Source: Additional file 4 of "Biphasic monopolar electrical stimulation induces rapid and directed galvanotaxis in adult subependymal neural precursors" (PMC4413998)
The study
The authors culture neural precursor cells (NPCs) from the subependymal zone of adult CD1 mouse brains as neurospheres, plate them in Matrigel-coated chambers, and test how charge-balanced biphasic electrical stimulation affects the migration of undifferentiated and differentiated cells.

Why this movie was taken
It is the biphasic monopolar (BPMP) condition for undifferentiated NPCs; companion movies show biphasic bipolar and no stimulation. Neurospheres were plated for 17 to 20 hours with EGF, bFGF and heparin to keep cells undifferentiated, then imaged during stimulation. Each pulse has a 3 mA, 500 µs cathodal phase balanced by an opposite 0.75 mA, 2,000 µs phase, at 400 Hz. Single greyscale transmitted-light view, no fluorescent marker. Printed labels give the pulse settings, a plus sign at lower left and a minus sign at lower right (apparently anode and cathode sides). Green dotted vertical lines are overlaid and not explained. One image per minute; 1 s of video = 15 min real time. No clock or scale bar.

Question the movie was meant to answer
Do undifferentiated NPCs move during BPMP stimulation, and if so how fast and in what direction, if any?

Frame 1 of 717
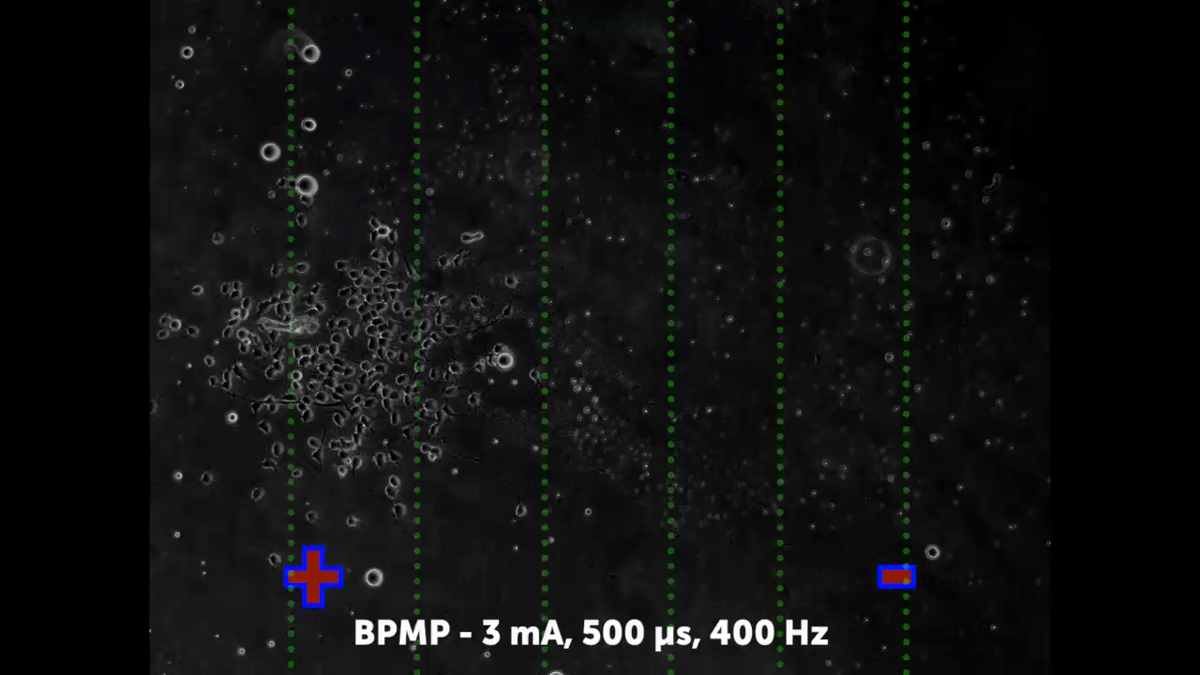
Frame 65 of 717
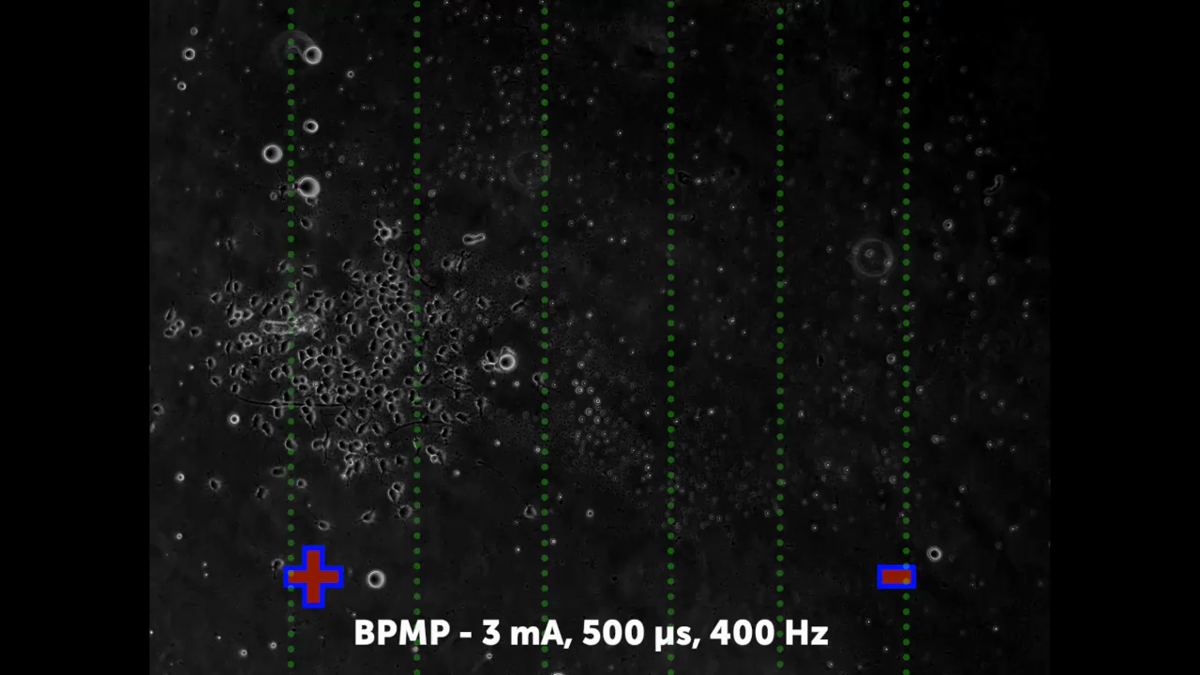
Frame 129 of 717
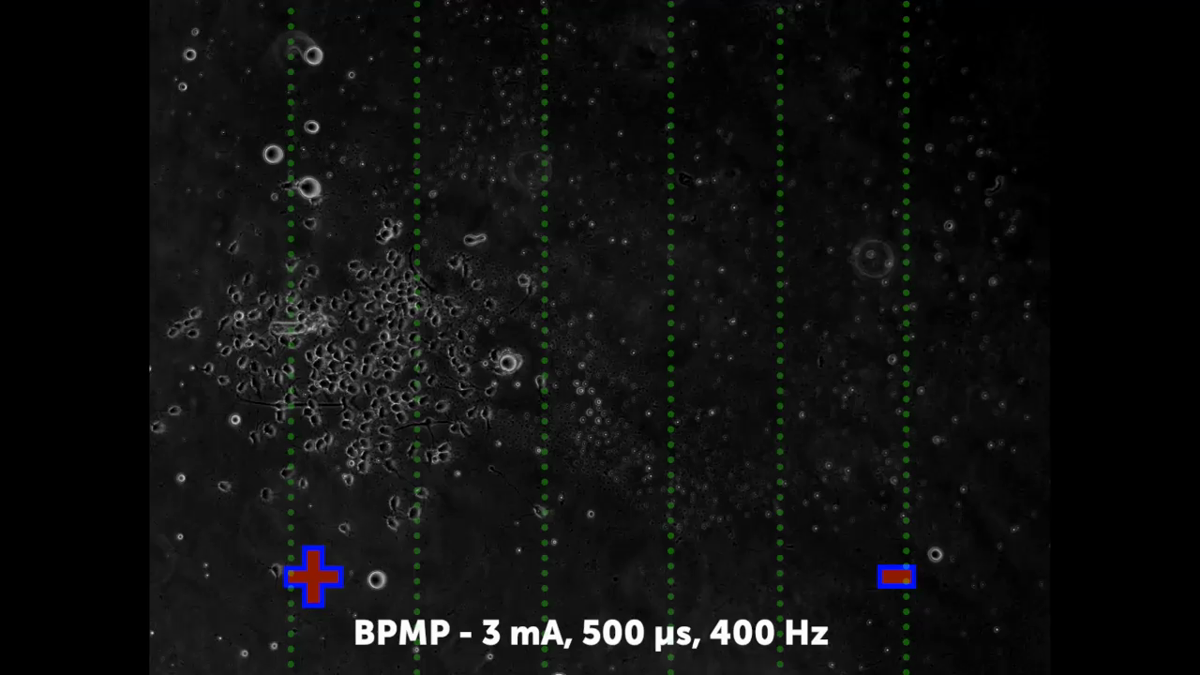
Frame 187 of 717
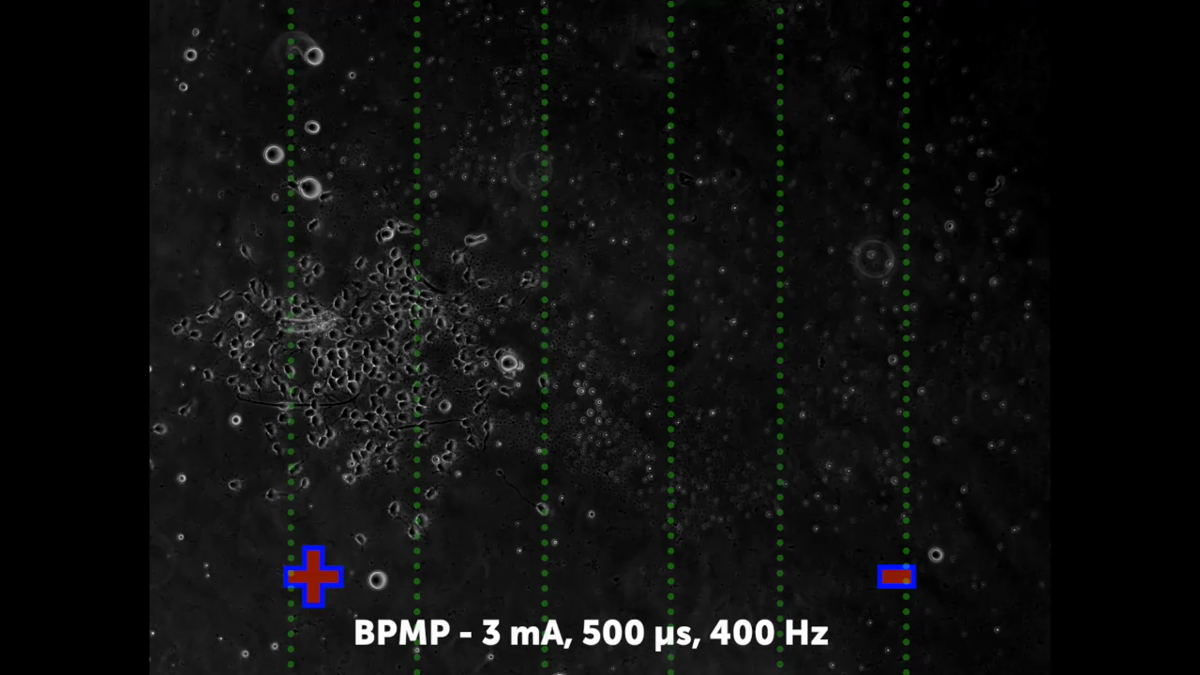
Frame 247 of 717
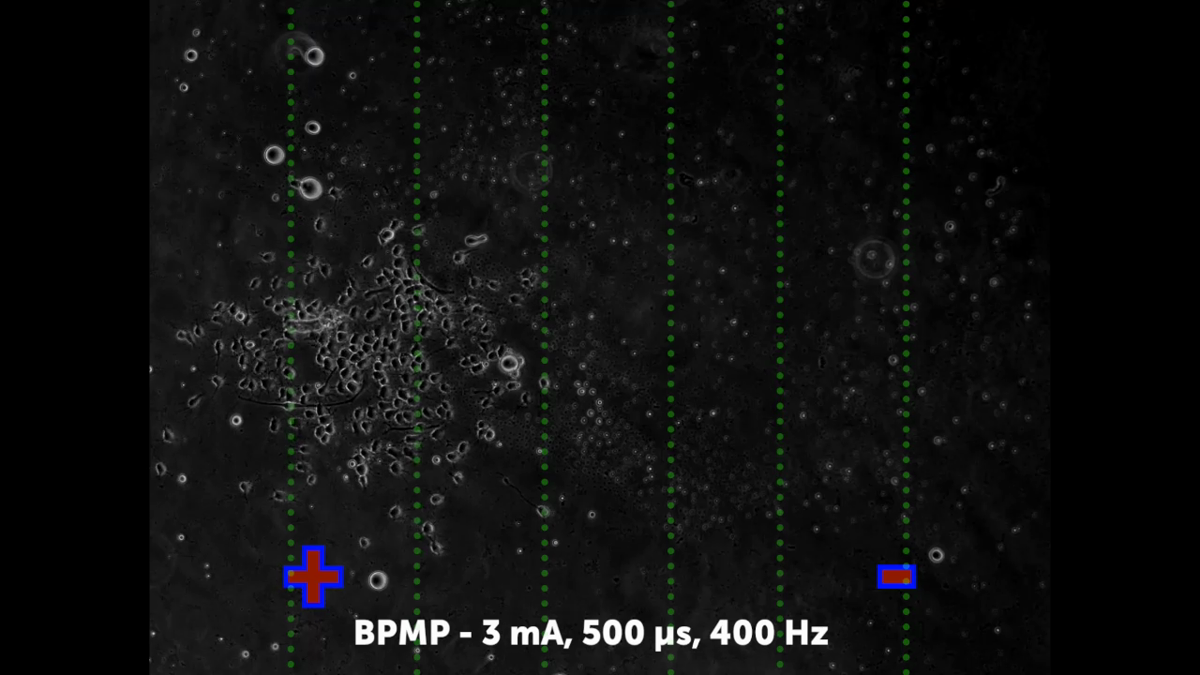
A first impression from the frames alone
Cells move cathode-ward under pulses that carry no net charge, including cells that must head back into the colony. Seen: the anode-side margin moves inward by about three to four body lengths while the cathode-facing edge moves outward, and the large round bodies stay fixed apart from a small early image shift. Spreading from a sphere would push the anode-side margin the other way, and flow should disturb the loose-looking bodies. Established: undifferentiated NPCs move cathodally in DC fields. Inference: cells may rectify the unequal phases, responding more to the strong 0.5 ms phase than to the weak 2 ms phase, which would require a nonlinear or threshold sensor. A small residual DC offset or an electrode-derived chemical gradient could give the same drift. The direction is the movie's own question; the mechanism of rectification is the open part.

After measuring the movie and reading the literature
Balanced electrical pulses pull neural precursors cathode-ward
In one filmed clump of brain precursor cells, 60 of 61 reliably tracked moving cells crawled toward the side marked minus under pulses with no net charge, including 19 of 20 that had to head back into the clump; this is the paper's own headline result, and the paper already proposes the threshold explanation.

What is not tested comes first. No polarity swap, cross-perfusion or long residual-DC record under these pulses was available, no replicate movie was supplied, and the poles are known only from printed labels. The mechanism is therefore inference, and the counts describe one colony.

Within that colony the movement is clear. The picture itself slides about 4.4 px the same way, but fixed bodies show that this is nearly over by frame 201. After subtracting it, 99 of 100 moving tracks end cathode-ward. Of 113 tracks only 74 passed a backward check; among those, 60 of 61 movers go to the minus side, by 57 px on average, with almost no vertical component.

The reader's sharpest point holds. Anode-side cells head back into the colony: 19 of 20 in the rear third move cathode-ward, by 53 px or about 3.5 cell widths, and tracks starting on that side end on cells in the last frame. Unstimulated cells on the left margin move outward instead, and symmetric pulses give 61 of 129 rightward. Differentiated cells under the same asymmetric pulses hardly move; their slight leftward lean (17 of 78 movers rightward) is within drift error.

Some measurements go the other way. Well-separated automated tracks are less directed (0.58 at 210 min, n=17; 0.12, n=6), perhaps because debris is included. In each interval 2 to 19% of moving patches go against the trend.

Galvanotaxis is the best explanation of the movement. Unequal response to the two phases is the most likely cause: the measured imbalance is under 1% and of the wrong sign for a DC leak, though recorded for half a second only. Electrodes sit behind agarose bridges, and in DC fields the same cells reverse with polarity and ignore cross-perfusion. Other systems give a mixed picture: retinal axons follow the long weak phase and Dictyostelium followed net charge.

None of the main claim is new. It is the paper's title result, plotted in Fig 3 and Additional file 5, with the differentiated controls in Fig 4 and Additional file 7. The threshold idea was the design rule for the waveform, and later work took it in vivo.

One small difference remains. Speed roughly doubles, from 0.094 to 0.179 px/min, with 43 of 61 cells faster later, while the paper's selected cells show flat speed. With one colony this is a footnote.

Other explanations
(1) Stage drift: rejected; 4.4 px against 57 px, and drift stopped while cells went on. (2) Radial spreading: rejected; 19 of 20 rear cells move inward, while unstimulated left-third cells move outward by 9.3 px. (3) Bulk flow: about 2%; 13 static objects moved +1.1 px. (4) Residual DC: about 12%; measured imbalance is small and of the wrong sign, but slow offset over 6 h was not recorded. (5) Electrode-derived chemical gradient: about 5%; Ag/AgCl electrodes sit in separate dishes behind 15 cm agarose bridges, movement is cathode-ward in 50 of 61 cells already in the first 30 min, DC galvanotaxis survives cross-perfusion; not tested under BPMP. The later rise in speed would fit a growing gradient, and also colony loosening or adaptation. (6) Rectification in the chamber or substrate instead of the cell: about 3%, untested. (7) Some fixed cue along x in this one dish: about 3%; no polarity swap, but the paper reports 95.9% of 674 cells cathodal in three experiments.

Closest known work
Nearest: PMC4413998 (source, opened): same finding, same threshold proposal; nothing of the main claim is left as new. PMC3166127 (opened in passages): same cells in DC fields; cathodal, 80% of 45 cells reversing within 15 min of polarity switch, unaffected by cross-perfusion, dense-core cells slower; differs in being DC. PMC6978916 (opened in passages): same group, BPMP in mouse brain, small but significant cathodal bias; differs in being in vivo. PMC10425404 (opened in passages): asymmetric charge-balanced waveforms direct retinal ganglion axons, with duration mattering more than amplitude and growth set by the long weak phase; opposite weighting, different cell response. PMC6112078 (opened in passages): Dictyostelium in bipolar pulses; direction followed net charge, neutral symmetric pulses gave random motion; unequal amplitudes were not among the waveforms seen. Babona-Pilipos 2018 (calcium influx) seen only as a reference in a check, not read. Left as new: only whole-colony detail (rear cells counted separately, possible slow build-up).

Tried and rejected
Motion-energy centroid shifted cathode-ward (357 to 414 px) but early values are contaminated by compression noise and drifting debris. Two scripts failed on errors. The right-most quintile of the main interval flow is mostly static small debris, so it was not used as the cathode-facing edge. Absolute speed was not converted: no scale bar, uncertain frame rate; a claim that the movie is slower than 0.78 um/min was dropped. Well-separated cells were expected to be faster and straighter, as in the DC paper; mine were slower (0.141 against 0.172 px/min, n=17) and less directed, possibly because debris is included. A search for a mechanism paper on zero-net-charge rectification in electrotaxis returned only physics papers.

